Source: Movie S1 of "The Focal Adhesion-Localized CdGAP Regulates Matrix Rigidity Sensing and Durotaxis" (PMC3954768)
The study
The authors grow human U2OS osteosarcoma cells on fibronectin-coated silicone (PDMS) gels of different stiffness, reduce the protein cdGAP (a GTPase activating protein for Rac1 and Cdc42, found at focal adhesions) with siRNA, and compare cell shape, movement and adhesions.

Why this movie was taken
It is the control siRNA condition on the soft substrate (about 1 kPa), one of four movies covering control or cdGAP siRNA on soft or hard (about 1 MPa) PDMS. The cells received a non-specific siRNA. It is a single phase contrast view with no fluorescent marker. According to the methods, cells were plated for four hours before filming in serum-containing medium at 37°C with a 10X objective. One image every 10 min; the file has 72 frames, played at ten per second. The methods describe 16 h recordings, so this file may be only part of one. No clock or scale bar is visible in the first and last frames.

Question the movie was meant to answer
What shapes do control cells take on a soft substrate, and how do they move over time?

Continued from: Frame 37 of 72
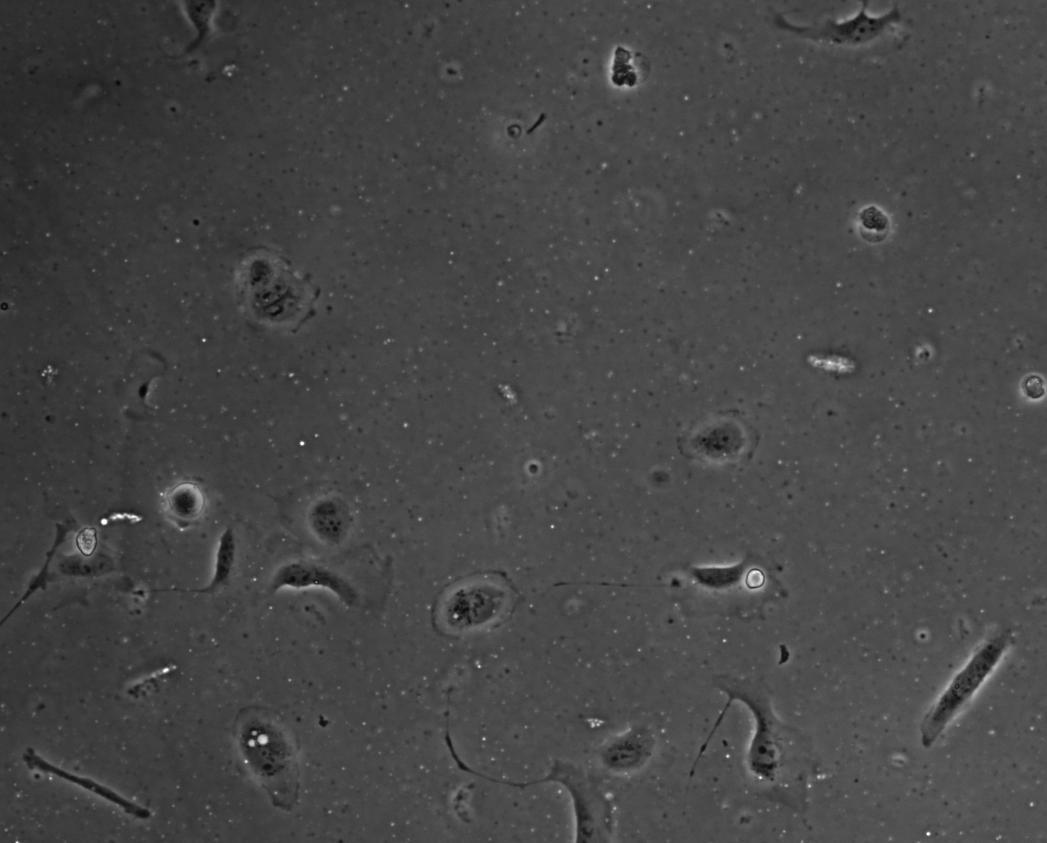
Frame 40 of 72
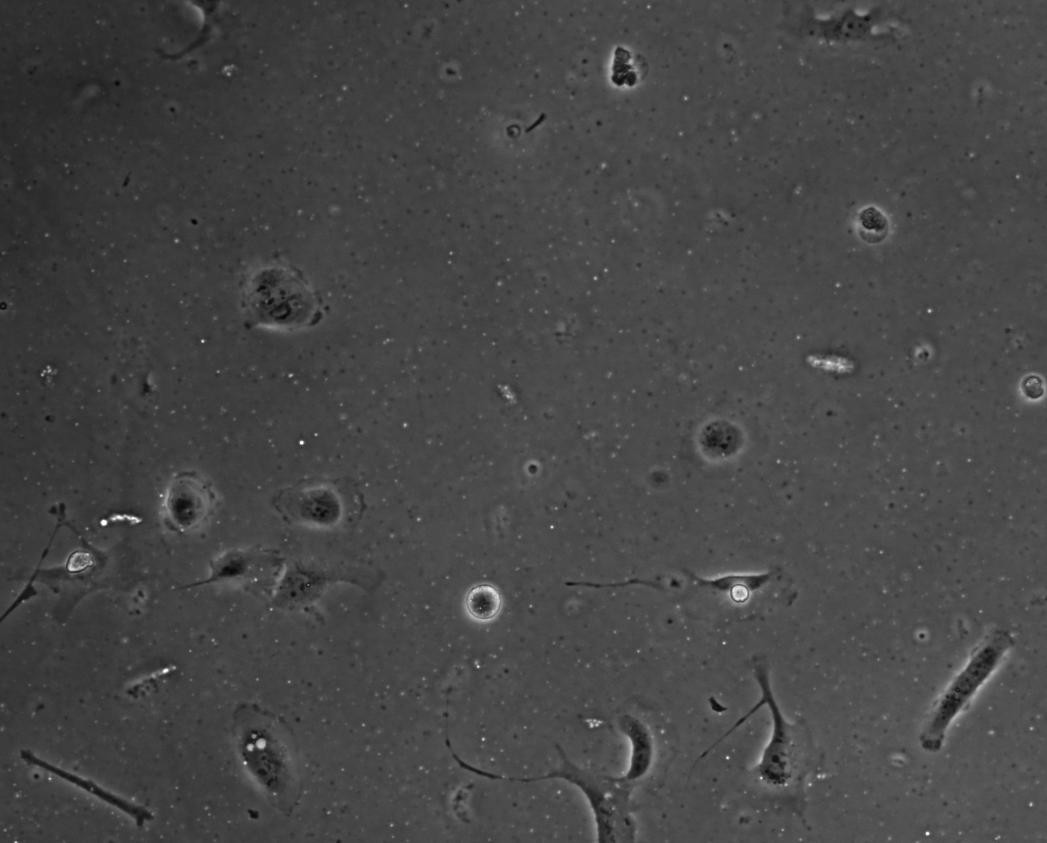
The central discoid cell, spread and unpolarised for hours, now probably enters mitosis. It keeps its lamella through frame 38, contracts to a phase-bright oval by frame 39 and is a smooth sphere by frame 40. Such cells can therefore release a broad footprint within about 10 to 20 min, although only cleavage would prove mitosis. The centre-right cell also withdraws its lamella but stays a flat, darker disc, so it may simply be cycling adhesion again.

The spherical post-division body reattaches, spreading a ragged lamella all around. No cleft is visible, but one daughter could lie over the other.

Left of centre, the former crescent cell, now a spindle with one tail, broadens toward the left-centre cell, which has lost its concave rear, and by frame 40 they share a bright contact seam. Near the lower edge, the oval cell bends into a crescent and touches its larger neighbour, while the right-hand cell narrows its upper lamella into a stalk. The multi-process cell stays tethered with little net travel, its taut concave edge persisting as the apoptotic remnant shifts beneath it.

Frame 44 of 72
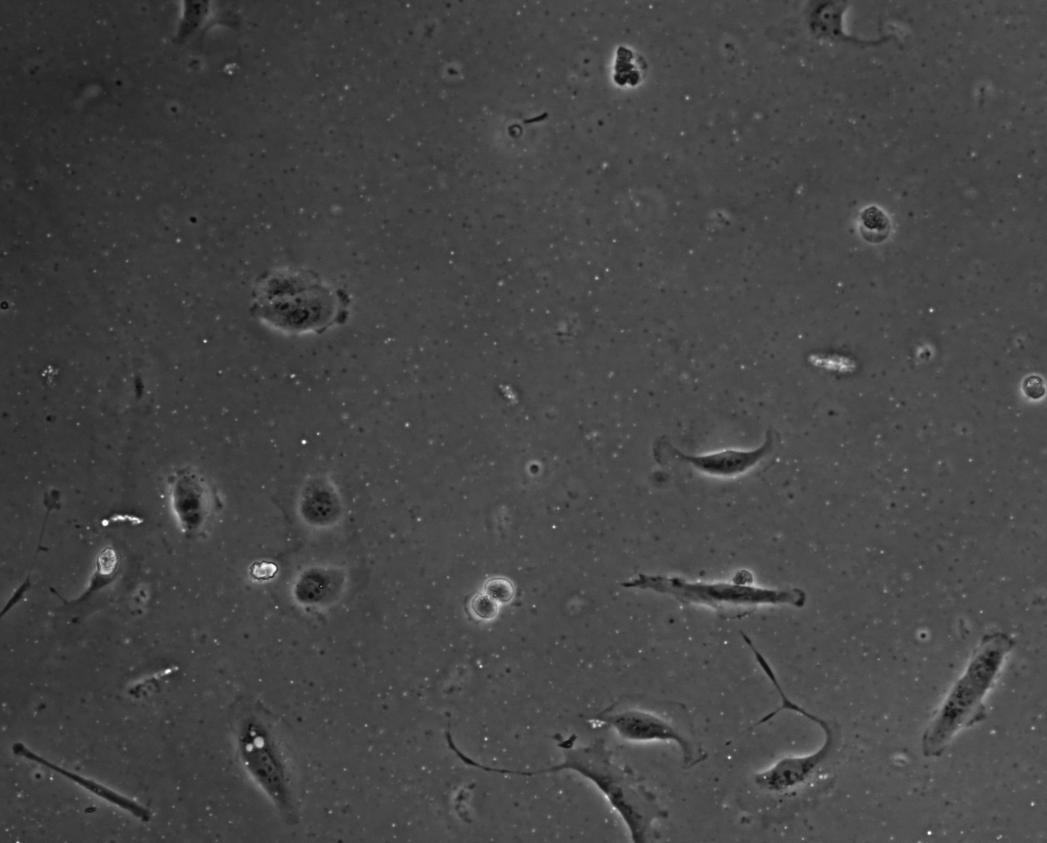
The central round cell was in mitosis: it stays spherical through frame 41 and has cleaved into two lobes by frame 42, about 20 min after becoming spherical. The lobes remain bright and touching at frame 44, so given how the earlier pairs closed up, completed abscission cannot be assumed.

Left of centre, the former crescent cell rounds and blebs by frame 41, just after meeting its neighbour, then shrinks to a bright, lobed body. This suggests apoptosis of a cell that had been migrating well; contact need not have caused it. Its neighbour draws in to a compact oval.

The centre-right cell breaks its discoid symmetry, elongating and then pulling a concave edge between two curved arms, as expected if contractility is resisted by adhesions at their tips. The multi-process cell draws its stalk into a thicker spindle, while its apoptotic remnant darkens by frame 43, probably through membrane failure.

The small lower crescent cell swings its concave rear toward its larger neighbour and moves off, whereas the right-hand cell advances with its branched tail still anchored.

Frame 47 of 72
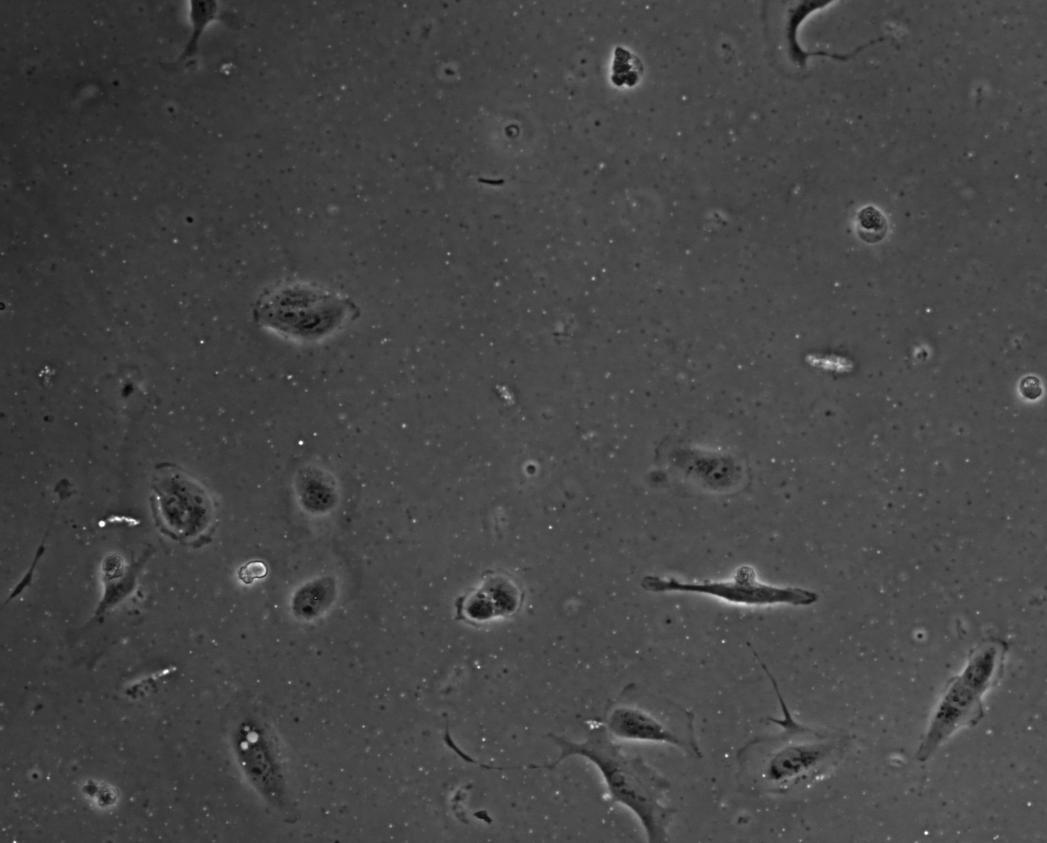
Adhesion is being re-established by the cell that cleaved in mid-field. Its lobes stay round and bright through frame 45, flatten together by frame 46, and by frame 47 share one outline with a ragged lamella. Bright material still lies between two darker bodies, so two tightly apposed daughters are likely, though a failed furrow is possible.

Polarity is again short-lived. The centre-right cell gives up both arms and its concave edge by frame 46 and returns to a lamella-ringed oval, with little travel. The right-hand lower cell thins its forked tail, then between frames 46 and 47 loses the thick stalk and spreads a lamella on that former rear side, probably as released tension lets protrusion resume.

The rod severed from the left-edge cell still spans its two ends at frame 46, over three hours after it was cut off, but is a small, granular, lobed body by frame 47. Without a visible nucleus it kept adhesion and tension for hours, then lost both within 10 min.

Near the left edge, a small cell that has carried a phase-bright granular body since the first frame draws back onto a stalk beneath it and flattens again; the passenger loses its brightness by frame 45.

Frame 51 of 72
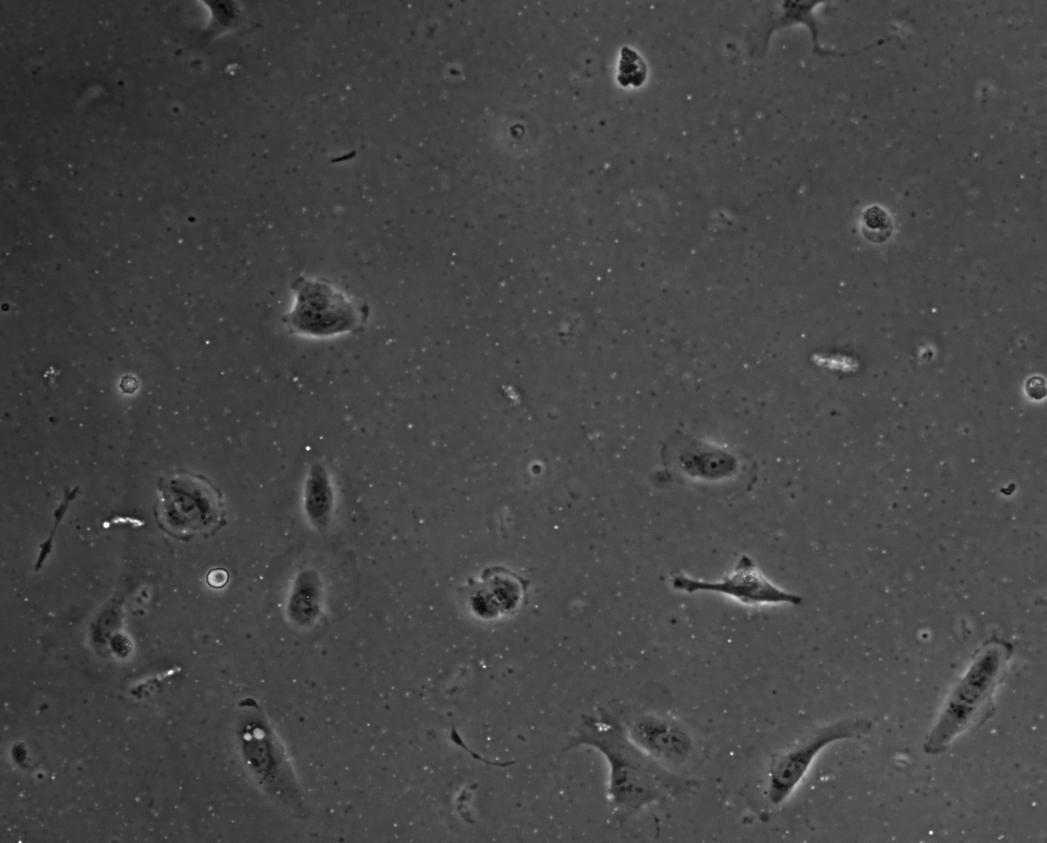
Torn rears and released tails again let the control cells set up new axes. The right-hand lower cell loses sight of its tethered thread by frame 50, having begun to lengthen by frame 49, and by frame 51 has become a curved spindle with one thick arm and a taut concave flank. Its lamella and body have been rebuilt on a new axis with little travel. Its larger neighbour snaps the process tethering it between frames 48 and 49, leaving a fragment on the gel, and draws that side in. The upper pair, long confined to one lens-shaped outline, keeps that form through frame 50, then pulls in one end within 10 min, probably by abrupt adhesion release under myosin II tension.

The multi-process cell shortens from both ends and thickens, but remains tethered. The mid-field post-division cell stays within one outline for another 40 min, but two dark bodies remain visible, so separation is undecided.

The former crescent cell's apoptotic body smooths into a shrunken sphere and drifts, so it is barely attached. The collapsed rod fragment blebs, then turns small and dark by frame 50, probably through membrane failure. Near the left edge, the granular passenger shifts from one side of its flattened carrier to the other.

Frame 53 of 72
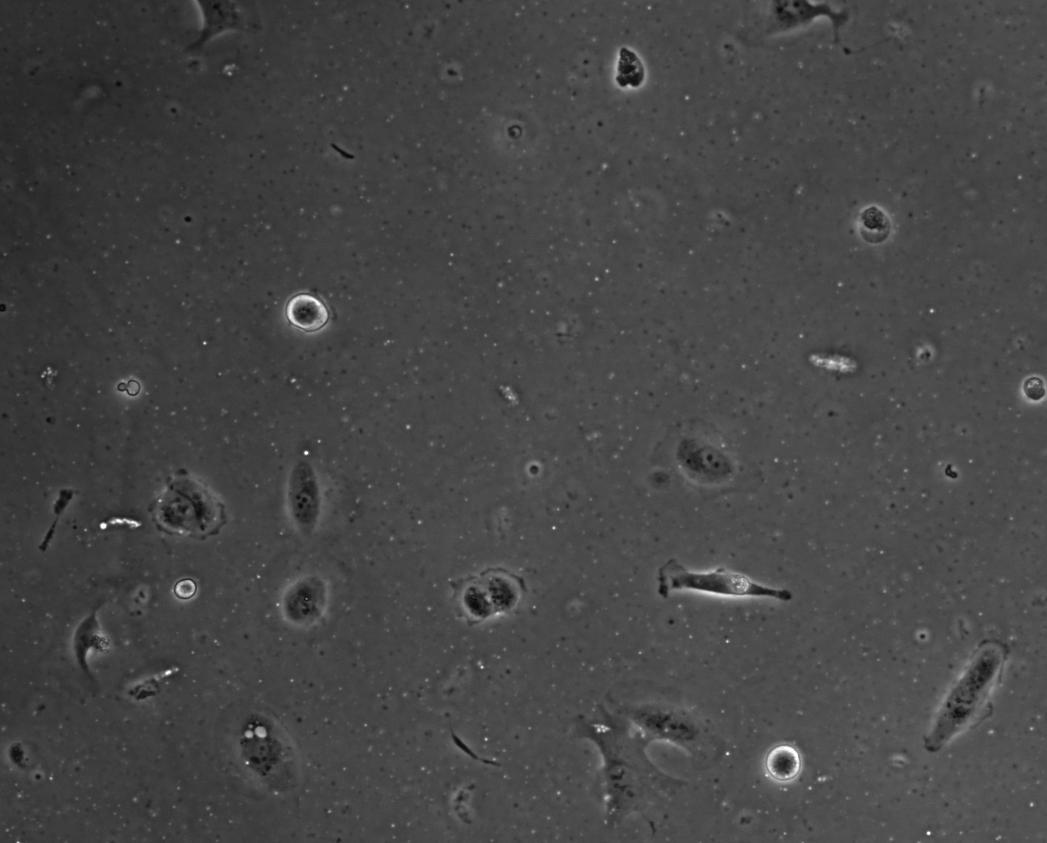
Two spread bodies dismantle their footprints almost in step, probably entering mitosis. The upper-left outline becomes an oval by frame 52 and a smooth phase-bright sphere by frame 53, so the end retraction I ascribed to abrupt adhesion release was probably early rounding. That outline took in two cells earlier, yet the sphere is no wider than other rounded cells, so how the two relate to it is unclear. The right-hand lower cell keeps its arm through frame 52, thickening at the body end, then draws everything into a sphere within 10 min. Adhesion disassembly and cortical stiffening would explain both, but only cleavage would prove mitosis, because interphase cells losing adhesion also round by actomyosin contraction [PMC10165398].

The mid-field post-division cell shows two dark bodies with a bright cleft between them, as expected of tightly apposed daughters.

The multi-process cell loses its apex and becomes a spindle with one flared, anchored end. The lower-left vacuolated cell loses its dark polar cap and tail, relaxing to an oval, while the flattened left-edge cell bows into a crescent with the granular body on its concave side.

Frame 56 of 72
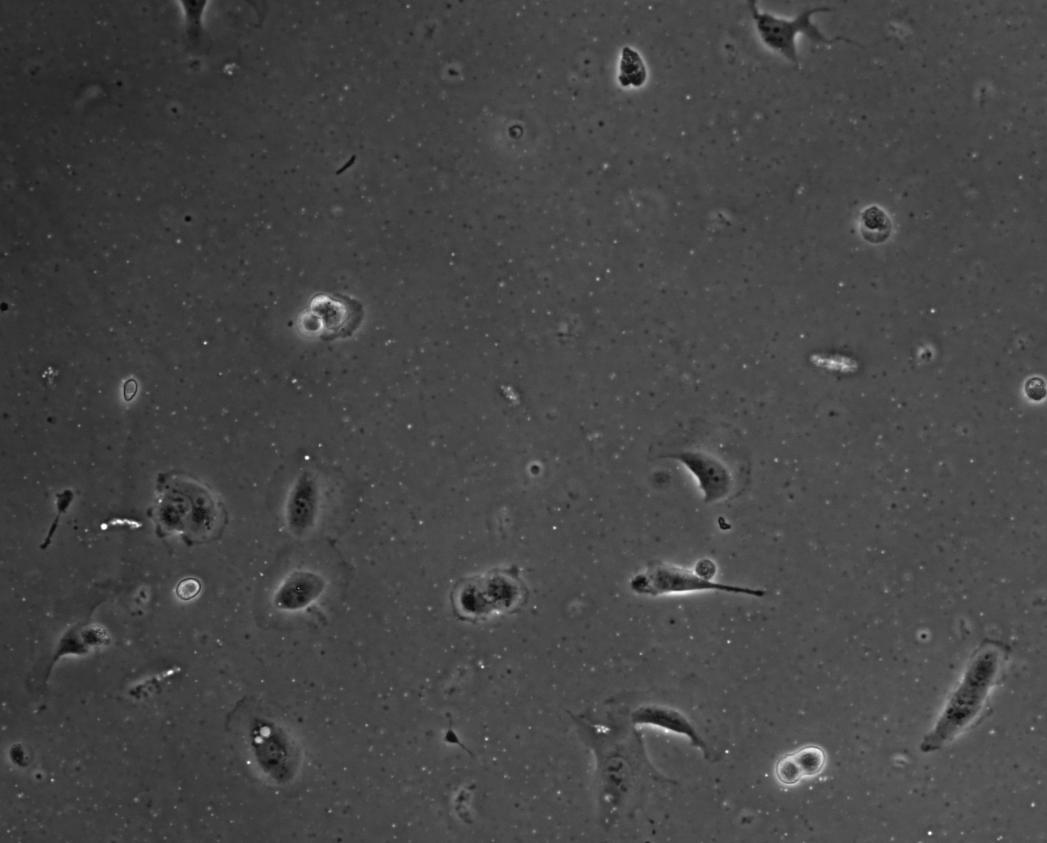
The right-hand lower cell was in mitosis: it stays spherical through frame 54 and has cleaved into two lobes by frame 55, 10 to 20 min after rounding was seen; the lobes overlap by frame 56. The upper-left sphere gives way to a bright ball beside a flatter granular body at frame 54, and later a ragged lamella with a smaller lobe. This could be division with unequal respreading, the two earlier cells coming apart again, or blebbing.

The first cell to divide, one broad outline since it respread, now shows two dark bodies inside its ragged lamella by frames 55 and 56, nearly 6 h after cleavage. Two overlapping daughters or two nuclei in one cell would both fit.

The multi-process cell finally moves as a unit: its flared end compacts into an advancing knob while the opposite tail thins and its tip slides the same way, so rear adhesions are now yielding. The apoptotic remnant shifts to its flank.

The centre-right cell breaks symmetry between frames 54 and 56, pulling one flank into a taut concave rear opposite its lamella. The smaller of the two touching cells near the lower edge likewise sharpens a concave edge, consistent with local myosin II tension between persisting adhesions.

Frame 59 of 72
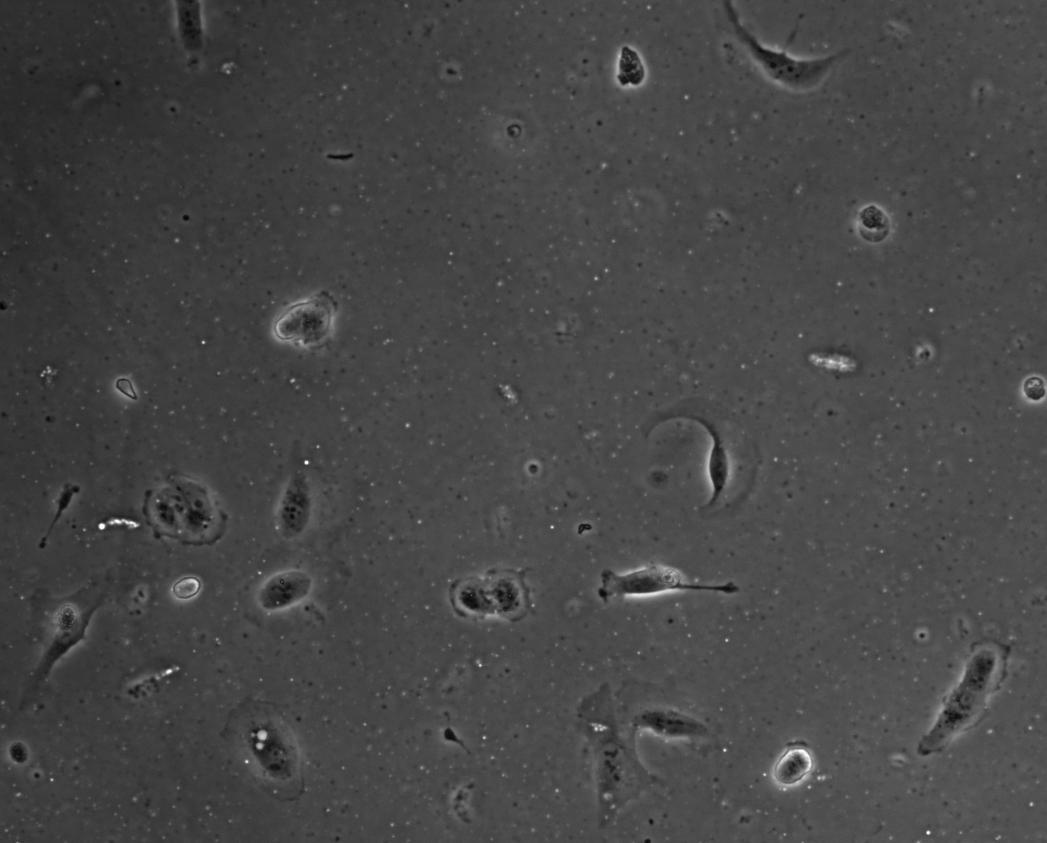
Cleaved lobes again close up on each other while still weakly attached. The right-hand lower cell keeps two lobes through frame 57, but they share one elongated outline by frame 58 and form a single phase-bright oval by frame 59. One daughter may have rolled against the other, or the furrow may have regressed. The upper-left body takes in its smaller lobe by frame 57 and respreads under a bright inner rim, as if one rounded body still lay on a flatter one, though a retracting bleb is also possible. The mid-field pair deepens its notch while ruffling at both ends, favouring two apposed daughters, and the first-divided cell keeps two dark bodies within one lamella.

The centre-right cell stretches into a thin crescent with a lamella on its convex side, as expected when protrusion advances while a taut rear stays anchored at both tips. The branched cell at the top edge likewise trades its processes for one convex front.

The multi-process cell advances, spreading its knob into small feet. Its apoptotic remnant now lies within its outline, either overlying it or perhaps being engulfed.

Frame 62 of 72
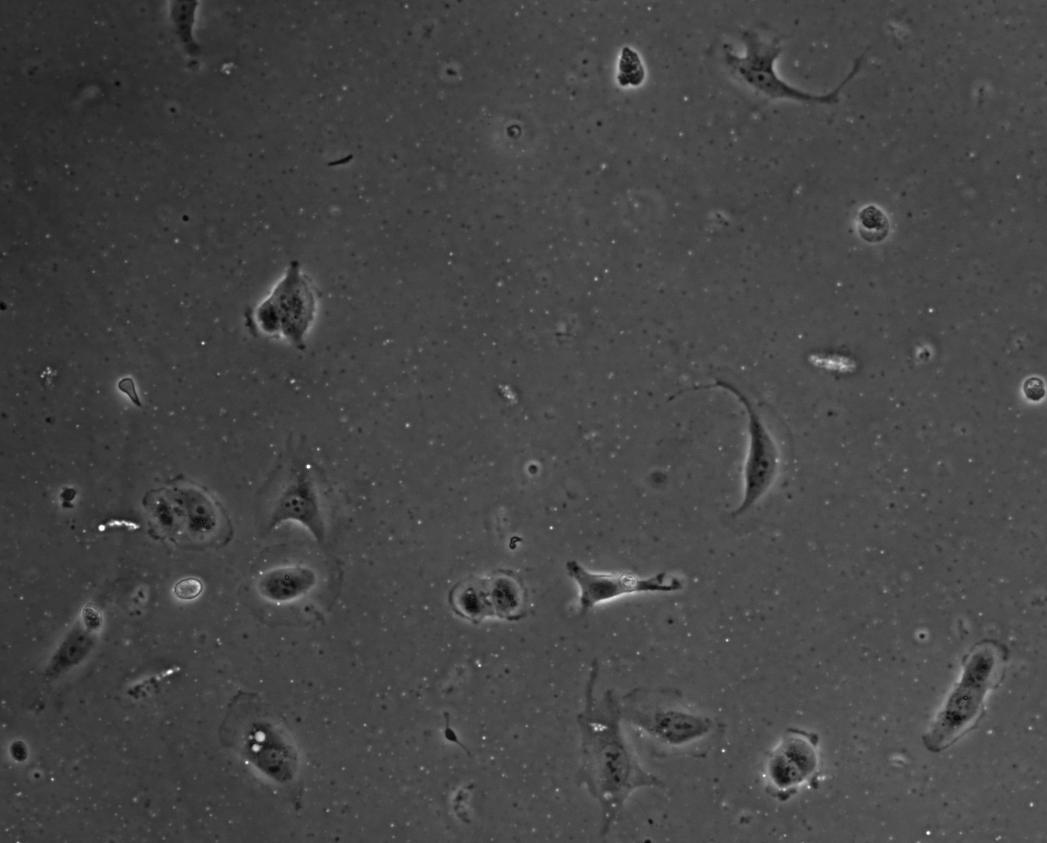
The centre-right cell now sustains real travel. Its rear kinks at frame 60, the lower end swings in by frame 61, and by frame 62 a broader crescent has advanced toward its convex lamella, leaving the upper tail as a beaded thread. Its nucleus moves about half a cell length in these 30 min. Probably Rac1-driven protrusion and myosin II-driven rear release are briefly coupled.

The multi-process cell also moves as a unit: its leading feet splay into a fork while the tail shortens, carrying the apoptotic remnant along.

Both recently rounded bodies re-adhere. The lower-right one flattens and darkens, and a bright seam shows between two dark halves by frame 61, so its daughters were probably pressed together rather than fused. The upper-left one darkens and extends short processes by frame 62, with a dark lobe beside the main body that could be a second cell.

Other polarity is short-lived. The top-edge cell replaces its long process with a ragged lamella by frame 62, leaving the opposite arm as a tail, and the smaller of the two touching cells near the lower edge fills its concave rear with lamella. Left of centre, a spindle instead builds a taut concave edge facing its neighbour.

